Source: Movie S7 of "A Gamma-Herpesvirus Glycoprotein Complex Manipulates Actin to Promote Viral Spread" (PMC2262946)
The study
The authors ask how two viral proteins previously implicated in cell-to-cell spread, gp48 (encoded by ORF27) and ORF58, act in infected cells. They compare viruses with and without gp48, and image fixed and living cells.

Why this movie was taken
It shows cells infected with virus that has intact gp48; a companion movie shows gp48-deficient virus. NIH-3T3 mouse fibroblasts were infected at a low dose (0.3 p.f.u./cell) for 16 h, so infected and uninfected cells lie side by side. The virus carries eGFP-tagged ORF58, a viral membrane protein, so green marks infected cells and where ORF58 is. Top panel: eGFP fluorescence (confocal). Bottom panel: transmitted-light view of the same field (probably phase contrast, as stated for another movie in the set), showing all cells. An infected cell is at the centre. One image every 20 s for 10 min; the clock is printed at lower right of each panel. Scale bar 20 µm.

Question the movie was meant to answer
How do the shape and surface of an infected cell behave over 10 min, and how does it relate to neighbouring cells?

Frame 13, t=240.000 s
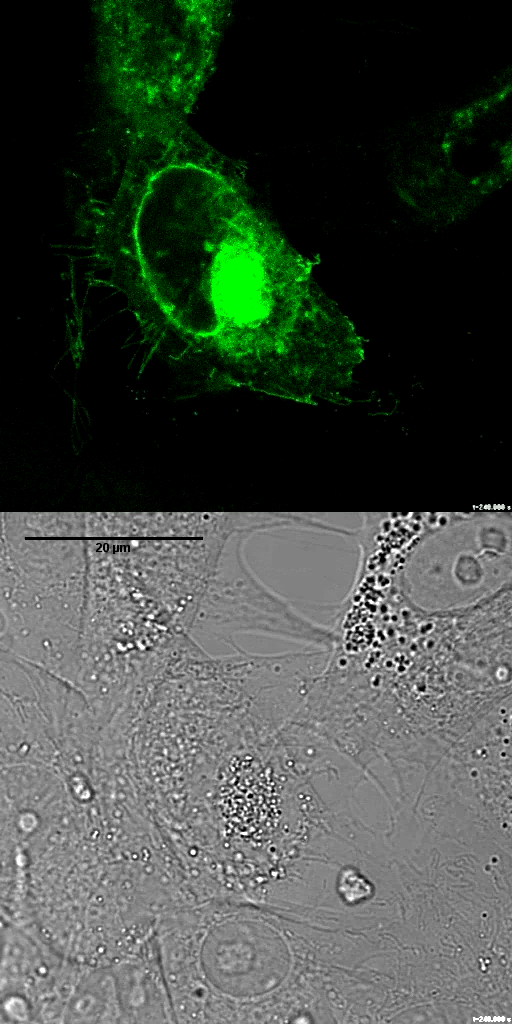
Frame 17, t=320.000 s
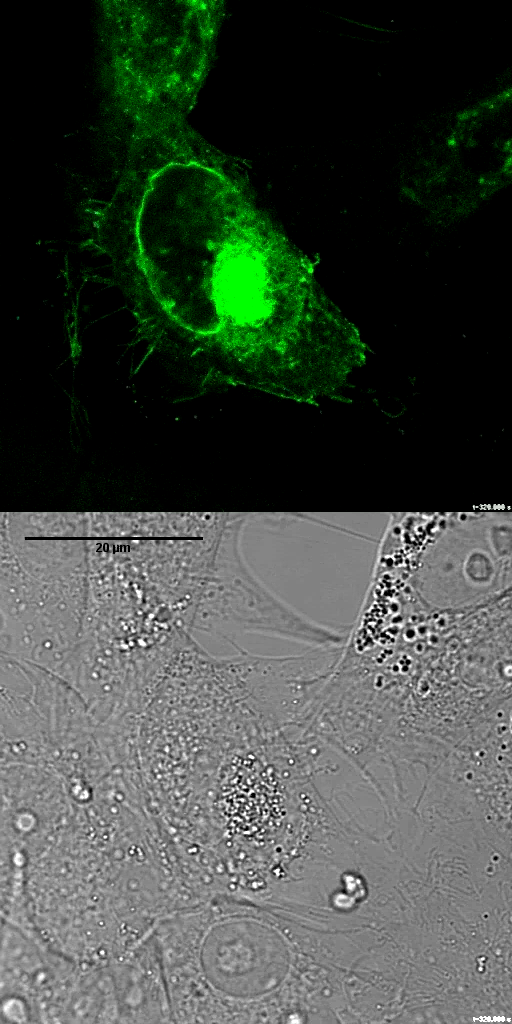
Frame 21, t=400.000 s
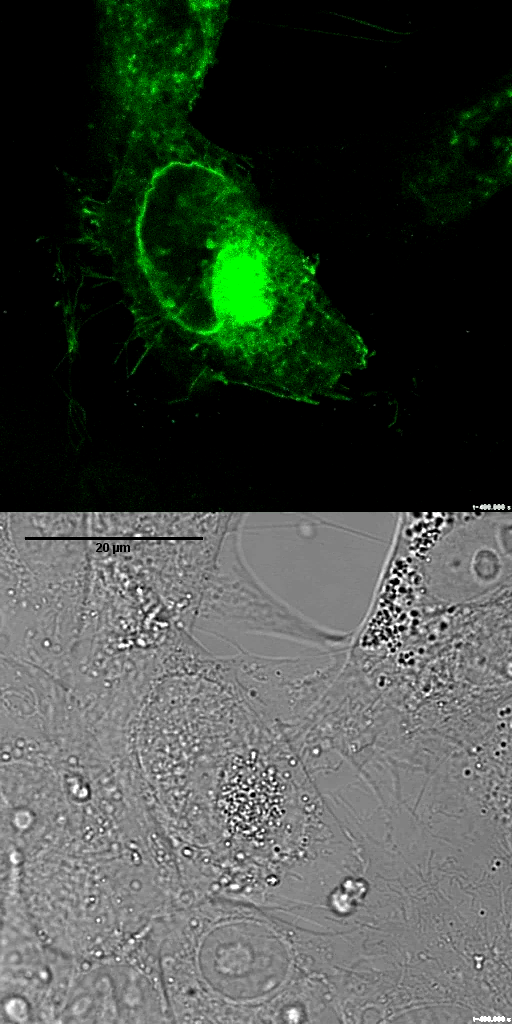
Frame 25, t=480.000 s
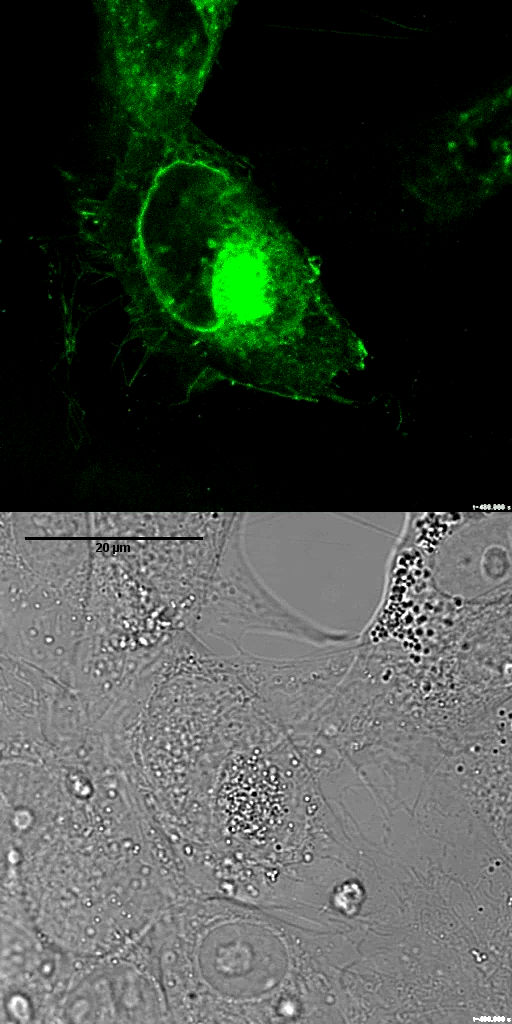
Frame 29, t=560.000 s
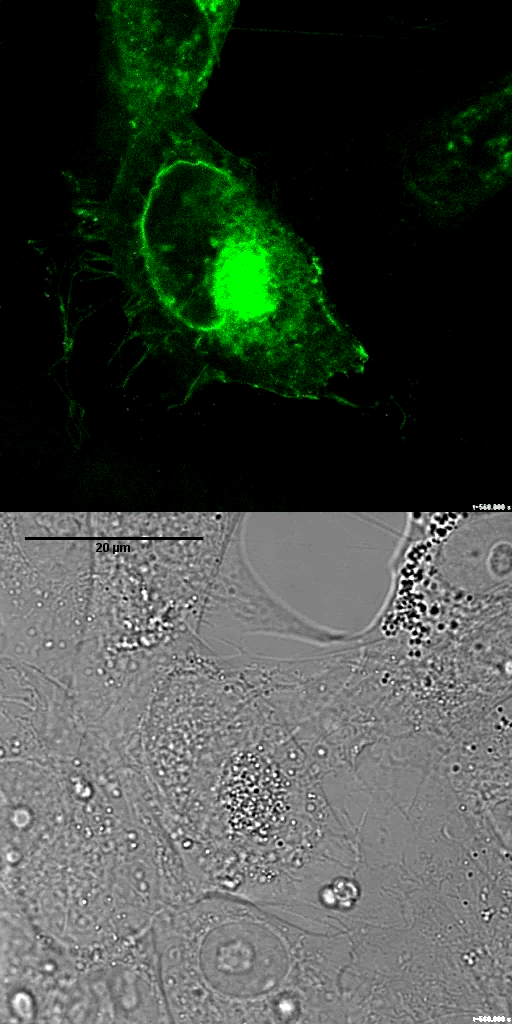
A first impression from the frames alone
A broad cell bridge resolves into fine ORF58-bearing lines that follow a retreating neighbour for minutes. Seen: as the granule-filled cell without obvious ORF58 draws back several micrometres, the bridge thins and fine ORF58 lines become clear from about frame 16. The lower one can be traced to the upper infected cell, and its far end keeps near the moving edge. Known: separating cells can draw out membrane tubes. Inference: infected membrane stays attached to a probably uninfected cell, making a lasting route or surface for virus movement. This is the best contact evidence in the movie and lies away from the central cell.

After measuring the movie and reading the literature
Viral-protein threads keep overlapping a retreating neighbour
In one neighbour followed for ten minutes, faint threads carrying a viral protein already lay across the cell at the start and still overlapped it for minutes as it drew back, but whether they were attached to it was not tested.

What is not shown comes first. Attachment of the threads to the neighbour needs depth and a label on that cell; this movie has neither. The test that could be run, whether thread ends step with the cell edge, was negative (r -0.38 to 0.17). Everything below rests on one neighbour, two main lines and one movie.

An unlabelled, granule-filled fibroblast draws its edge back 6.0 µm in ten minutes, while the upper infected cell shifts only slightly. The green lines across the opening gap are real: off-line background is near zero, no frames repeat, focus is steady.

The first reader saw a bridge resolve into lines at about frame 16. Faint lines are already there in frame 1 and overlie the neighbour by about 4.5 µm. One later coincides with a fibre of the bridge; the lower one runs beneath the bridge and is continuous to the infected cell in frames 22-24. Between frames 15 and 16 the cell edge jumps 0.9 µm. The upper line brightens around then, but the rise starts before the jump and fades by frame 31, and it was nearly as straight in three earlier frames. So tension is a guess; passing through the optical plane would look the same.

Does infected-cell membrane go with the neighbour? The best evidence is from dots, not lines. Green dots just inside the edge appear in 26 of 31 frames, against 1 of 31 in a gap window; in frames 5-24 they step with the edge (r=0.79) and jump 9 px when it jumps 8. The lower line's end advances 2.7 µm by frame 25, then falls back to its starting position by frames 29-30; the upper end drifts outward but is lost after frame 28. Whether the dots are virions, frond pieces or vesicles is unknown.

In S5, with gp48, fronds again lie over an unlabelled neighbour. In S6, without gp48, thin-line detections are few and mostly false. One movie per virus does not establish cause for these lines.

The paper already reports fronds contacting uninfected cells, and describes distal fronds as mostly fixed, presumably to plastic, with tension breaking them. Fig. 4B shows this movie but not these lines; the other figures viewed do not show such an event. Virus-linked nanotubes and tethering filopodia are known. What remains is a modest single case: overlap outlasting retreat, with viral-protein dots carried along. Two membrane labels in a z-stack would decide it.

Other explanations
(1) Lines lying above or below the neighbour, unattached, with visible length set by which part is in the optical plane: not excluded; it explains unlinked steps and rise-and-fall of brightness; about 0.3. (2) Threads fixed to the dish and uncovered as the cell leaves: the dots and the shifting line positions argue against it for the dots and upper line, but the lower end's return to its starting x weakens the argument for that line; about 0.1. (3) New tethers drawn out by separation: against as the only origin, since lines exist in frame 1; later stretching possible; about 0.1 as main origin. (4) Upper line from a cell above the field: its near end leaves the frame, not excluded. (5) Whole-field focus or stage drift: sharpness flat, regions move in different directions; unlikely.

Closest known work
PMC2262946 (opened) is nearest: same movie, virus and label; reports contact with uninfected cells, fixed distal fronds, tension and breakage, virions outside fronds. Left as new: one case in which overlap outlasts several micrometres of neighbour retreat and ORF58 dots move with that neighbour. PMC10904554 (opened, passages): review listing MHV-68 gp48 among virus-induced nanotubes, and protrusion and cell-dislodgement routes; no such event. PMC3369929 (opened, passages): HIV filopodia from dendritic cells tether T cells and move them closer; different virus and cells. PMC13237313 and PMC13059447 (not opened, abstracts only): nanotube formation; pseudorabies nanotubes. Retroviral filopodial bridges, ref. 22 of the source (not opened).

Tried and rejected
Withdrawn from my first draft: 'straightened' (residuals hardly differ before and after); 'advanced 9.9 µm with the cell' (mixed lines); single-punctum r=0.91 as proof (trend only); 'S6 detections sit beside infected-cell patches' (most are false positives at nuclei or borders, or one upper-left patch). Failed measures: brightest-column edge finder, contiguous lower-end tracker, bend tracker. The re-traced bend jumps between frames and is not relied on. Nucleolus tracking stopped at frame 23 at the image border, after 3.4 µm. Left fronds as a dish-fixed control also moved about 21 px and cannot serve. Common stage drift rejected. The ridge rule misses many short fronds and finds false ones.

